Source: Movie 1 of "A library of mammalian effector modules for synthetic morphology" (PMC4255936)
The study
The authors build a set of tetracycline-inducible genes, each intended to control one basic cell behaviour, and test them one at a time in T-REx-293 cells, a human embryonic kidney (HEK) line that stably expresses the tetracycline repressor.

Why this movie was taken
It tests the module carrying mouse Casp2 (caspase-2, a cysteine protease) behind a tetracycline-responsive promoter. The cells are clone THAP2-2, a stably transfected clone chosen as representative. Tetracycline (1 µg/mL in the paper's tests of this module) is added to switch the gene on. The view is a single greyscale transmitted-light field of cells in culture, with no fluorescent marker. Images were taken every 30 min for 70 h after tetracycline addition (142 frames). The field is 1 mm across. No clock or scale bar is visible in the frames supplied. The text also cites this movie for uninduced cells, but the caption mentions only tetracycline-treated cells and only one panel is seen.

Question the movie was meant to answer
What happens to the shape, attachment, number and arrangement of the cells after the gene is switched on, and when?

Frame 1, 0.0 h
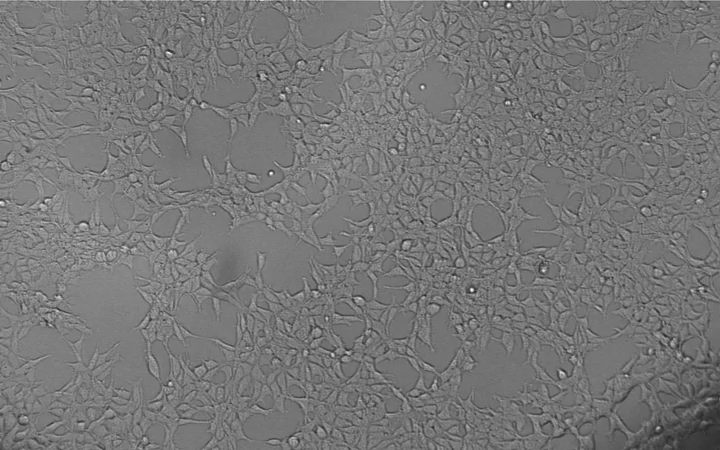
These are human embryonic kidney cells growing as an attached sheet, each carrying mouse Casp2 behind a promoter that the tetracycline repressor holds shut. Tetracycline binds the repressor and releases it from the DNA, so the cells can begin to transcribe the gene. Caspase-2 is made as an inactive precursor. From other work, crowding these precursors together lets them dimerise and cleave one another, and overexpression alone can be enough. The active protease can cut Bid, leading mitochondria to release cytochrome c and executioner caspases to dismantle the cytoskeleton and adhesions. The experiment asks whether one induced gene can drive this elimination, and how quickly protein build-up turns into cell death.

At the start the population looks healthy and well attached. Most cells lie flat, polygonal or spindle-shaped, and join into a nearly continuous network. Cells bordering the open patches of substrate stretch tapered processes across them, which requires working adhesions and an intact actin cytoskeleton. The few rounded, refractile cells are probably a mix of cells in mitosis and occasional dying or loosely attached ones; transmitted light cannot separate these in a single frame. No widespread death is visible, as expected before much caspase-2 could have accumulated.

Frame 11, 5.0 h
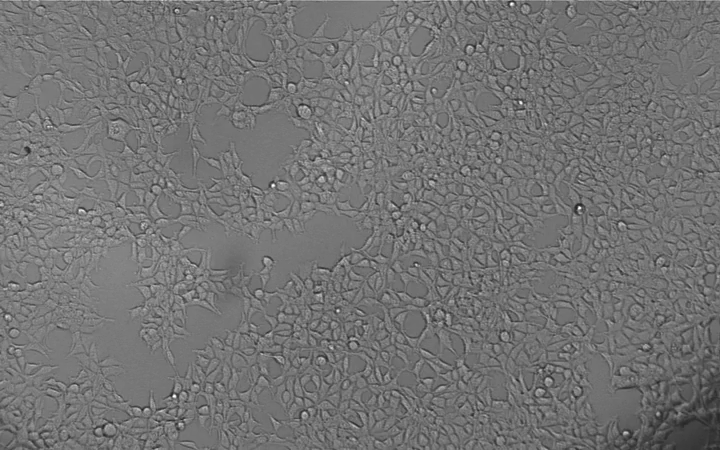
The cells are still alive, attached and moving five hours after tetracycline, so any caspase-2 made so far has not caused widespread death. Over most of the field they spread and crawl into the small openings, and by 5 h many of these have shrunk or closed, leaving tightly packed polygonal cells. Elsewhere cells lose the thin bridges that divided neighbouring spaces: within the first 1.5 h two adjoining gaps merge, and larger clearings persist. This is probably actomyosin tension pulling a cohesive sheet together where its grip on the substrate is weak, ordinary HEK behaviour that needs no caspase.

From about 2.5 h more cells round up, scattered singly among flat neighbours. Most are smooth and unfragmented, which fits mitosis, though early caspase-driven loss of adhesion could look the same. A few granular, broken-looking cells suggest sporadic death. Transcription and translation have probably begun, but active protease would still have to accumulate.

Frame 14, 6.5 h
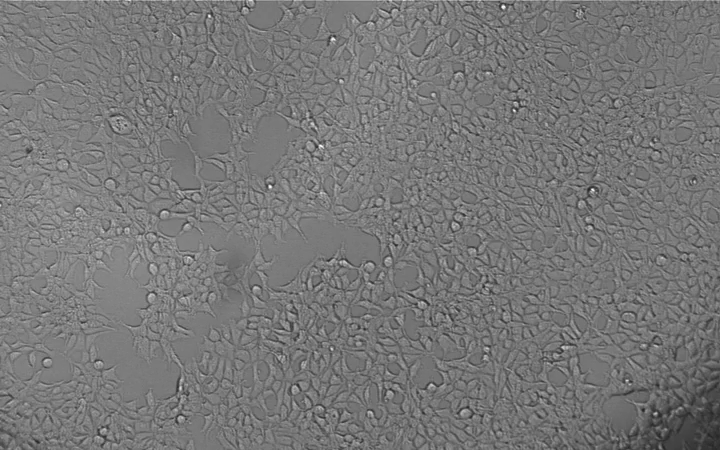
The sheet is still healing its gaps rather than breaking down, so at 6.5 h any caspase-2 present is below the level needed to disable adhesion or motility across the population. Cells bordering the largest upper clearing extend and crawl across it, and by 6.0–6.5 h they have divided it into smaller openings. Others advance into the clearings below, and the gap among the cells near the dark corner narrows too. This needs actin-driven protrusion and new substrate contacts; it also shows that the earlier opening of gaps was local and not the start of a general retraction.

Rounded cells stay scattered. Several that were round at 5.0 h are no longer evident at their sites half an hour later, while flat cells occupy the area, and some round cells lie in touching pairs. That favours mitosis and re-spreading over death, although half-hour sampling cannot trace every cell. The few highly refractile or broken-looking cells probably represent sporadic death, with no clear increase yet.

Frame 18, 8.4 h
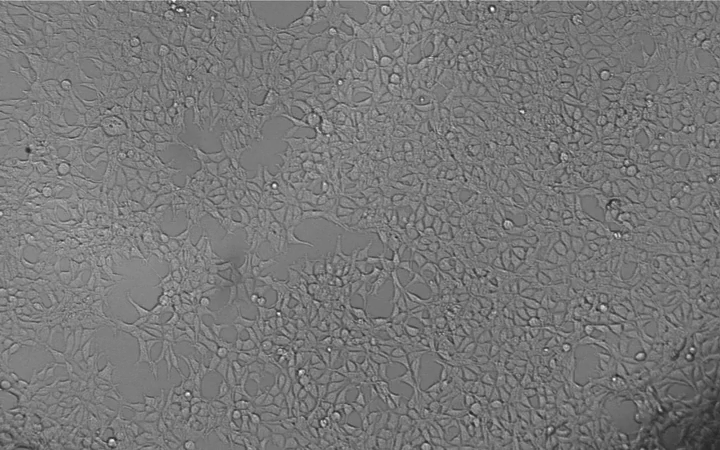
The sheet is still remodelling rather than dying, so 8.4 h after tetracycline any active caspase-2 remains too low, or too well restrained, to stop most cells adhering and crawling. Cells around the upper pair of clearings push lobes and processes inward and narrow them. Those bordering the central clearing send tapered protrusions into it, and it becomes shallower. Just below its far end, cells pull apart and widen a small gap, most clearly from 7.4 h, while strands of stretched cells still span its edges. This exchange of openings fits migration balanced against tension within the sheet.

One highly refractile cell, already present at 6.5 h, ends up in a clump of rounded, irregular cells beside a newly opened hole. It is probably dying or dead, with neighbours detaching or contracting around it, but a single site cannot be assigned to caspase-2. Elsewhere, smooth round cells and touching pairs come and go without a sustained increase, again favouring mitosis over a wave of apoptosis.

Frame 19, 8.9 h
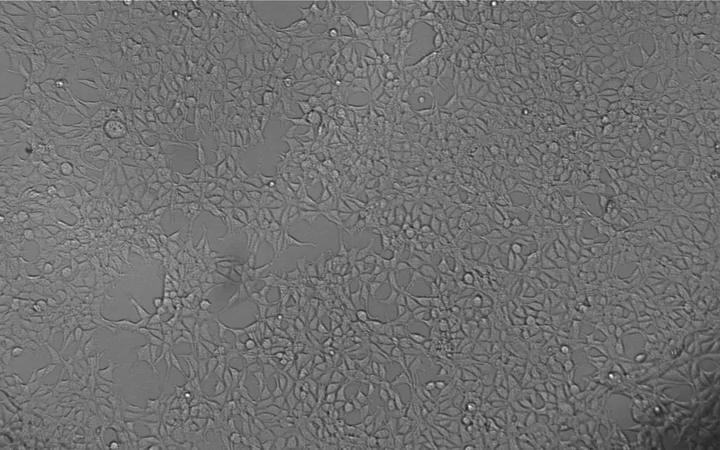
The sheet keeps trading openings at 8.9 h, so most cells still have working adhesions and actin-driven motility, and caspase-2 has no visible population-wide effect yet. Toward the dark corner, cells push into the tall clearing and narrow it, while the small gap beside it widens around a rounded, refractile cell. The upper pair of clearings also shrinks as cells extend across them. Other small gaps open in the upper sheet and below the central clearing, probably where tension outpaces local spreading.

The clump I thought was detaching now looks flatter, and cells bridge the adjoining hole into two; most of those neighbours were therefore probably contracted temporarily, not dying, although a dark, irregular remnant persists. Nearby, a smooth round cell gives way to an irregular, broken-looking cluster, possibly an isolated death. A large granular cell at upper left becomes rounder, which could be mitotic rounding or early injury. These remain single-cell events, with no clear rise in death.

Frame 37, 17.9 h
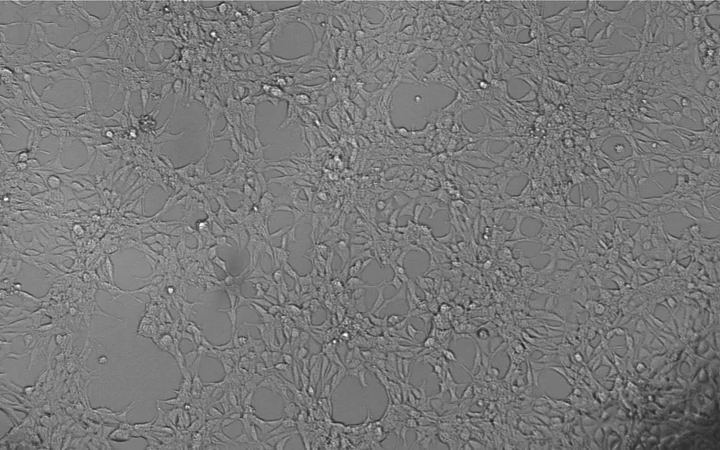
The balance in the sheet has tipped from spreading to retraction. The central clearing keeps filling until about 12 h, but clearings at lower left are already merging and widening, so total open substrate holds steady at about 3–4% from 8 to 15 h. From about 15 h, and faster after 16.4 h, openings appear across most of the field, including the formerly continuous right side, and open substrate roughly doubles to about 7% by 17.9 h. Many cells are elongated and drawn into cords and granular clumps around smooth, rounded holes. Such concave edges fit actomyosin tension in cells that still hold one another while substrate grip weakens.

This is the first field-wide change and could be early caspase-2 action: in apoptotic fibroblasts, caspase cleavage of ROCK1 drives forceful contraction (PMC8087448), although that comes with blebbing, which most cells here lack. Tetracycline alone is unlikely: in the companion movie of parental cells given tetracycline, the sheet stays continuous and advances into a scratch from 6 to 18 h. Crowding of this clone remains possible. Refractile bodies become more frequent, and a blebbed cell at upper left is probably dying, but most cells remain attached.

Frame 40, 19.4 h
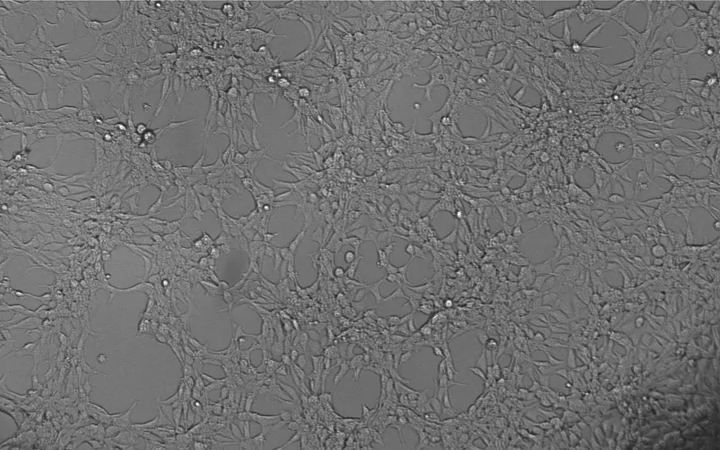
The sheet keeps pulling itself into cords and clumps, but its cells still hold enough grip to crawl, so retraction and repair run side by side. Toward the right, two neighbouring gaps lose the thin strand between them and leave one wider opening by 19.4 h. Below the centre, cells draw apart into two broad holes. In the upper right, stretched cells radiate from a tightening clump, as expected if actomyosin tension passes through cell–cell junctions. Yet cells push processes into the upper-central clearing and the lower central one, and a gap near the dark corner shrinks. A complete, population-wide loss of adhesion is therefore unlikely.

The blebbed cell at upper left gives way by 18.4 h to a persistent cluster of refractile round bodies, which supports its death, probably by apoptosis. A dark, granular round cell in the lower right half also persists without re-spreading, unlike a typical mitosis. Such deaths remain scattered, compatible with cells reaching a lethal caspase-2 dose at different times, or with background loss.

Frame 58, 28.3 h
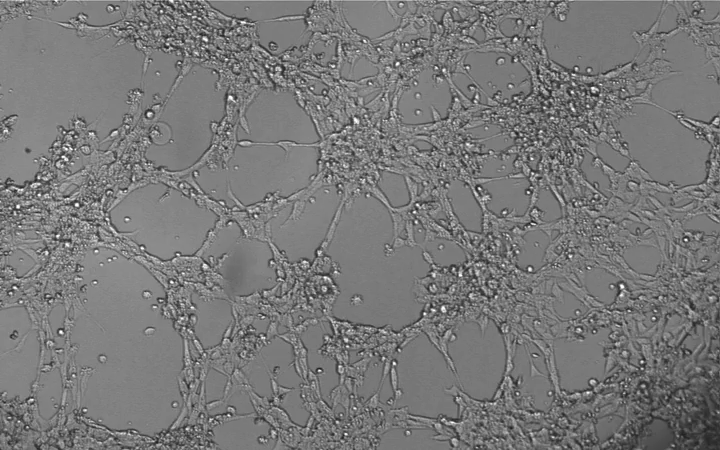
The population moves from retraction into widespread death, with the two overlapping: cells pull together first, then the clumps break up. Between about 21 and 24 h, connecting strands give way, gaps near the centre merge, and a large clearing opens at upper left. Over the same hours the tightest clumps become coarsely granular, and refractile bodies, already slightly commoner since about 16 h, multiply; by 25 h they are about three times as frequent as at 19.4 h, and they rise further by 28.3 h. A few more of these bodies lie loose in the clearings. This fits apoptotic contraction, blebbing and detachment, probably as more cells cross a lethal caspase-2 threshold, although without an uninduced control crowding or overgrowth remains possible.

The refractile cluster at upper left leaves one swollen round cell by 22.3 h, then a granular remnant with a clear membrane balloon by 23.8 h. That cell probably ended by lysis, as apoptotic cells often do in culture without phagocytes. Death is not synchronous: stretched cells still span the holes, and flatter, elongated cells persist toward the lower right, probably reflecting unequal caspase dose or sensitivity.

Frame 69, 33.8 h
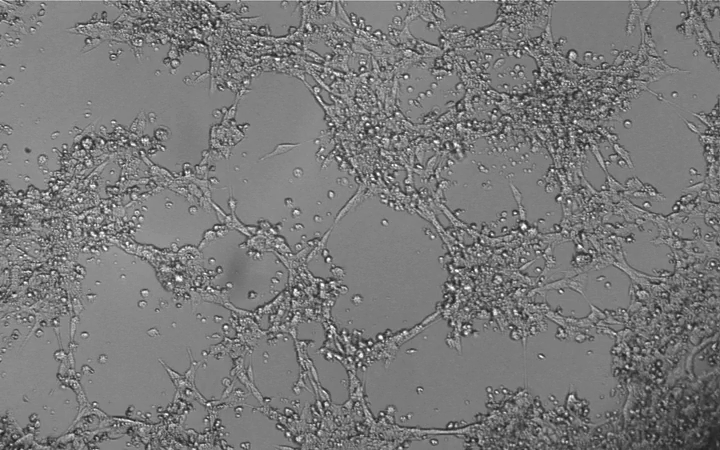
Death is spreading into the cells that had held out, while tension keeps tearing the network apart. Cells toward the lower right, many still flat and elongated at 28.3 h, become mostly granular and rounded by 33.8 h. This fits cells reaching a lethal caspase-2 dose at different times, though death spreading through a starved, crowded culture could look similar. Loose round bodies multiply in the clearings, especially from about 32 h, as expected if executioner caspases dismantle adhesions.

Most strands between the lower-right clump and the sheet below give way by 30.3 h, merging the gaps and leaving a thin tether. In the upper centre, a bridging cell loses its neighbours by 30.8 h yet remains a flat spindle, so its links failed before its substrate grip. Other survivors spread across the right-hand gap and subdivide it by 32.8 h, showing working protrusion and adhesion. A dark granular mass beside them persists from 29.3 h without re-spreading, probably dead cells.

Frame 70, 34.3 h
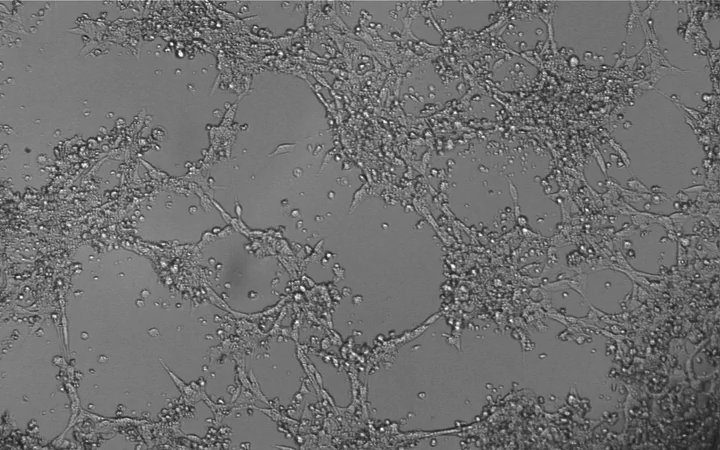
Tension is now breaking the network's last links faster than the surviving cells can replace them. Within this half hour the stretched cells bridging the middle of the field part, and the upper-central clearing joins the large one below. The broken ends draw back into short, tapered stubs on opposite edges, as expected when a cord under actomyosin tension loses a junction or one of its cells dies. The thin tether from the lower-right clump to the sheet below fades to a partial trace, but the focus also changes here, so it may be thinning and not yet broken.

At the left, cells hanging below the granular mass are drawn into a longer, thinner strand, while the neighbouring clump tightens and a swollen round cell on its rim is lost from view, perhaps detached or lysed. The isolated spindle in the upper centre is shorter but still flat, so some cells keep their substrate grip. Debris and rounded cells show no clear jump, which suggests mainly mechanical failure of a network already weakened by death, probably caspase-2-driven.

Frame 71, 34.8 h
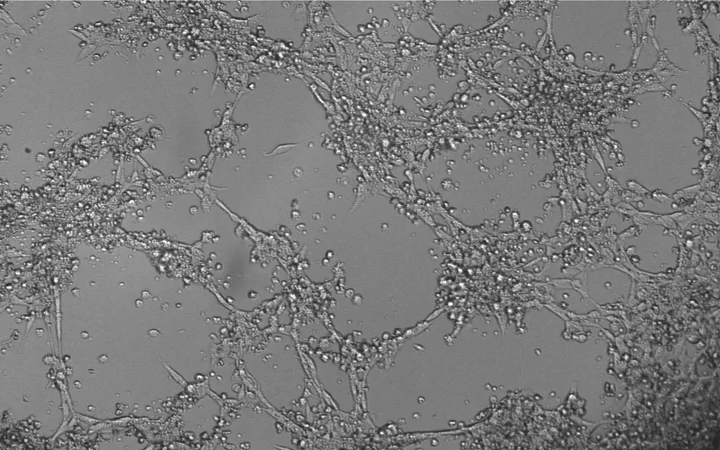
The network loses another link, and the surviving cells absorb the load without the whole structure collapsing. On the left, the short bridge from the granular clump to the diagonal cord parts, merging the clearings on either side. Its clump end recoils into a rounded, knobbly stub while the cord stays taut, as expected when a contractile strand fails at a junction or through the death of one of its cells. Probably caspase-driven death weakens these links and actomyosin tension breaks them, but this movie cannot separate the two.

The mass to the left keeps tightening. A hole widens in its upper part, and its lower edge draws up, leaving stretched cells as tapered spikes beside the long hanging strand, which still holds. In the right-central gap, a stretched cell loses its long process and becomes hard to distinguish from rounded neighbours. The isolated upper-central spindle lengthens again, so its earlier shortening was reversible and its cytoskeleton and substrate grip still work. Loose bodies show no clear jump.

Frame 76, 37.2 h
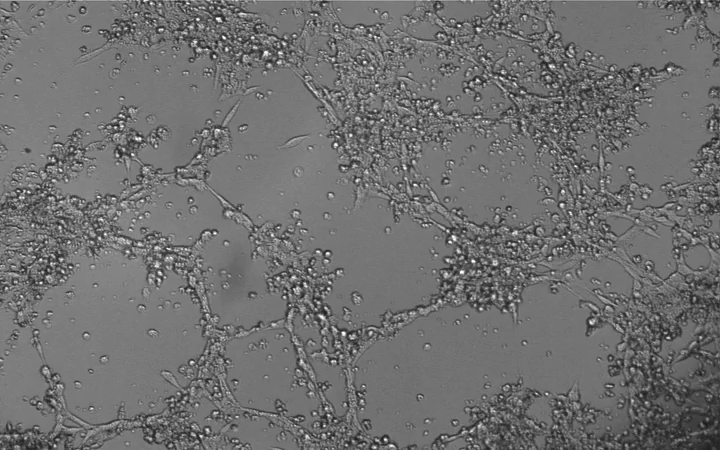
The network is failing at several anchor points at once, so contractile cords and dying cells are separating into islands. The upper-right clump loses its link across the clearing to its right between 35.7 and 36.2 h, then its strand to the upper sheet by 36.7 h. It recoils into a pointed end capped by rounded cells, as expected when tension loses its anchor. Below it, one of the paired cords to the right parts by 37.2 h. The left mass looks looser and more granular, its upper arch opens, and the long hanging strand thins to little more than a spindle cell. This fits rounding and junction loss, probably caspase-2-driven.

Some cells still respond. After the upper-left cord breaks by about 35.7 h, a spindle at its stub extends back toward the opposite clump. Flat cells around the right-hand gaps and the isolated spindle also persist, so commitment to death remains uneven.

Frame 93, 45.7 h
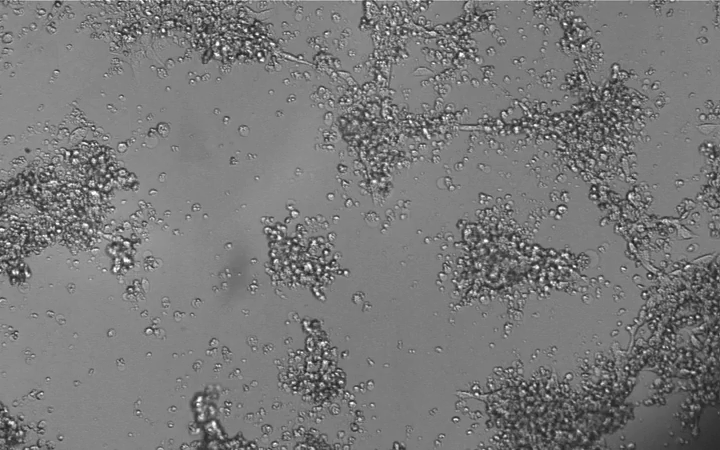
The network collapses into separate islands as dying cells and contracting clumps lose their shared anchors. The long left strand snaps and recoils between 38.7 and 40.2 h, as does the cord joining the middle clumps. The arm descending from the left mass fails by 42.7 h, and the cord from the upper-central clump into the right-central one by 44.2 h. By 45.7 h the middle column has become two islands.

Each freed piece shortens and thickens within an hour or two, showing that some cells still contract. The retreating lower-left cord leaves a trail of small round bodies, probably dead cells or fragments, and its remnant rises partly out of focus, suggesting it is peeling off the substrate. Some bodies are pale and swollen, as after secondary lysis.

Survivors remain: a stretched cell re-bridges the upper-left gap by 41.7 h, and a taut cord still joins the upper clumps. The isolated spindle is gone. This pattern fits uneven caspase-2-driven death, though crowding or starvation could contribute.

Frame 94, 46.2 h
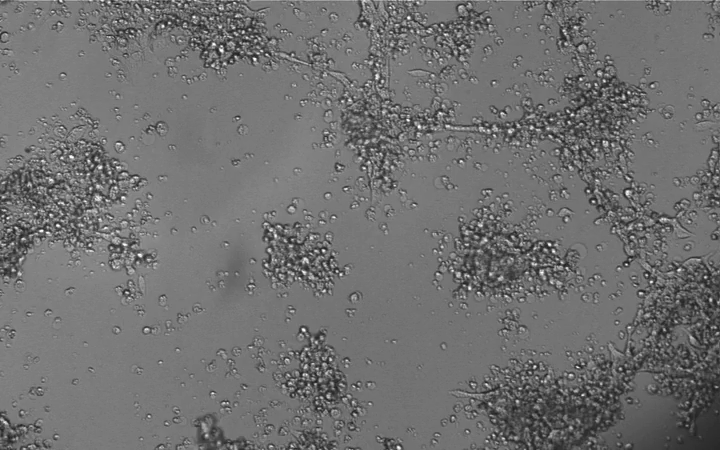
The islands keep compacting and shedding cells, while the surviving cords still carry tension. The middle-left island draws in its corners and lower tail and becomes rounder within half an hour, as expected when contractile cells hold one another but no longer have outside anchors. The lower-left cord remnant also shortens. Below the right-central island, the hanging tail of rounded cells gives way to a small separate cluster, so junctions are probably failing at its rim. A pale membrane balloon persists at that island's tip and fits secondary lysis.

Some cells still work against this loss. The cord between the upper clumps holds, with a longer smooth stretch exposed. On the lower-right mass, a tapered cell keeps the process it was already stretching across the edge of the clearing, and a flat triangular cell nearby stays spread. Survivors therefore keep some actin function and substrate grip, probably because caspase-2 dose or sensitivity remains uneven.

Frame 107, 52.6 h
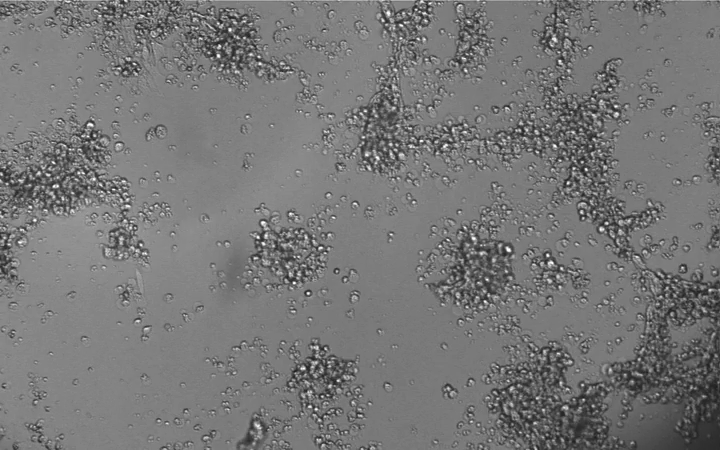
The remaining islands lose their connections and round up, and some of the last stretched cells now fail. The cord between the upper-left mass and upper-central clump parts by about 47–48 h. The upper-central clump also draws in its lower tail. The bridge between the two upper clumps loses its smooth, taut stretch and becomes a loose row of rounded cells, yet it still holds, so the cells in it remain joined and may still carry some tension. The right-central island sheds its arm as a separate cluster by 49.6 h while its body compacts, and from about 50 h a cleft divides the lower-right mass. Contraction therefore continues while junctions fail, probably because caspase-2-driven death removes cells unevenly.

The flat triangular cell at right stays spread until about 50 h, then gives way to rounded bodies, consistent with late death or detachment. Nearby, smooth stretched cells still form a narrowing neck to the lower-right mass, and a spindle persists below the left one. Pale balloons beside the shed cluster fit continuing secondary lysis.

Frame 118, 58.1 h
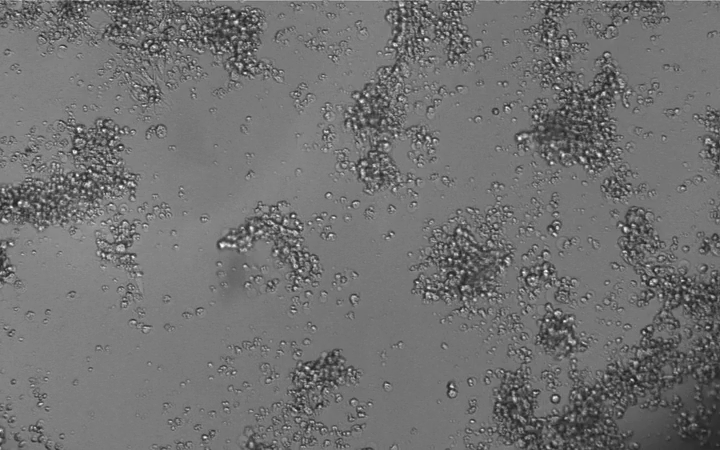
The islands are still being broken up by their own contraction, so some cells keep working actomyosin and junctions even this late. The row of rounded cells between the two upper clumps parts by 53.6 h; its right-hand stump recoils at once, showing that the row was under tension, then draws into a compact mass over the next few hours. That clump also sheds its lower tail as a separate cluster by about 56 h. The smooth neck below stretches at 53.6 h, then fails by about 57 h, leaving mostly rounded cells there. A lobe of the lower-right mass pinches off into a round island by 57.1 h.

Other islands lose integrity: the middle-left one opens into an arch from 56.1 h, and the upper-central clump narrows into two lobes. Uneven death and detachment, probably caspase-2-driven, would create such weak points. Stretched cells beneath the upper-left mass persist, so killing remains incomplete. The flat spindle below the left mass also stays attached, partly overlapped by round bodies, but it does not move or change shape, so whether it is alive is unclear.

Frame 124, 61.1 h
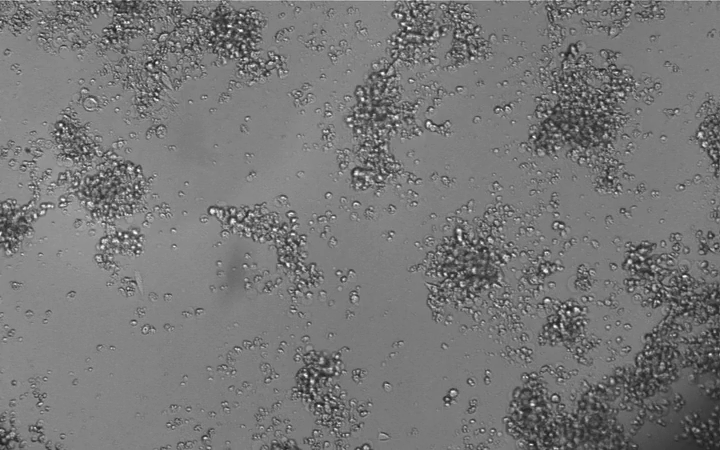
The left mass tears apart under its own contraction, showing that some cells inside it still generate force and hold their neighbours. Its band thins until 59.6 h and parts by 60.1 h. Within the next hour, the central piece rounds into a compact island while its upper lobe narrows at the waist. A loose row of round cells trails from the other stump, so the break probably ran through dead or weakly joined cells. The small cluster below also tightens, and the upper-right clump separates from the cells above it.

The free tip of the middle-left arch swings back and forth between frames, so it has probably peeled off the substrate and drifts passively. Beside the left mass, a pale balloon becomes a clear sphere, consistent with secondary lysis.

The flat spindle below the left mass keeps its place and outline throughout, which shows lasting attachment but not that it is alive. The stretched cells beneath the upper-left mass are better evidence of survival, because they shift and reshape between frames; caspase-2-driven killing, if that is the cause, remains incomplete.

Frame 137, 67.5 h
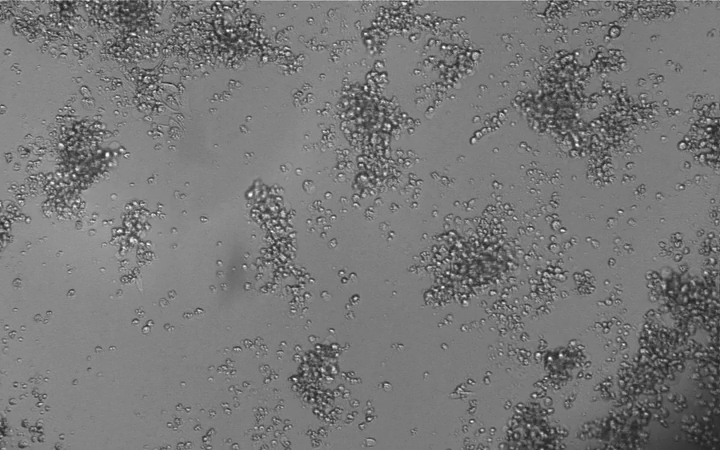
Most islands keep compacting or failing at weak points, but the clearest new event is recovery: one cell regains its grip on the substrate. Near the lower centre, a refractile round cell with a smaller body stuck to it turns in place until about 62 h. It then flattens from about 63.5 h, puts out a thin process by 64.5 h, and by 67.5 h lies spread and tapered beneath some round debris. Re-spreading needs working integrin adhesion and actin assembly, so this cell is alive more than 60 h after induction, perhaps with low or silenced Casp2 expression, or resistance.

The left island's upper lobe is drawn into its main body by about 62–63 h; the combined mass then turns and compacts, probably with little substrate grip left. The arch's free tip keeps swinging and looks short and thick at 67.5 h, which could be the raised tip tilting and not contraction. The upper-right island opens a deep cleft from about 64.5 h, and the lower-right mass pulls in its projecting arm, mostly between 65.5 and 67.5 h.

Beneath the upper-left mass, stretched cells with long processes stand out more clearly. The pale sphere beside the left island has collapsed, as a lysed cell would.

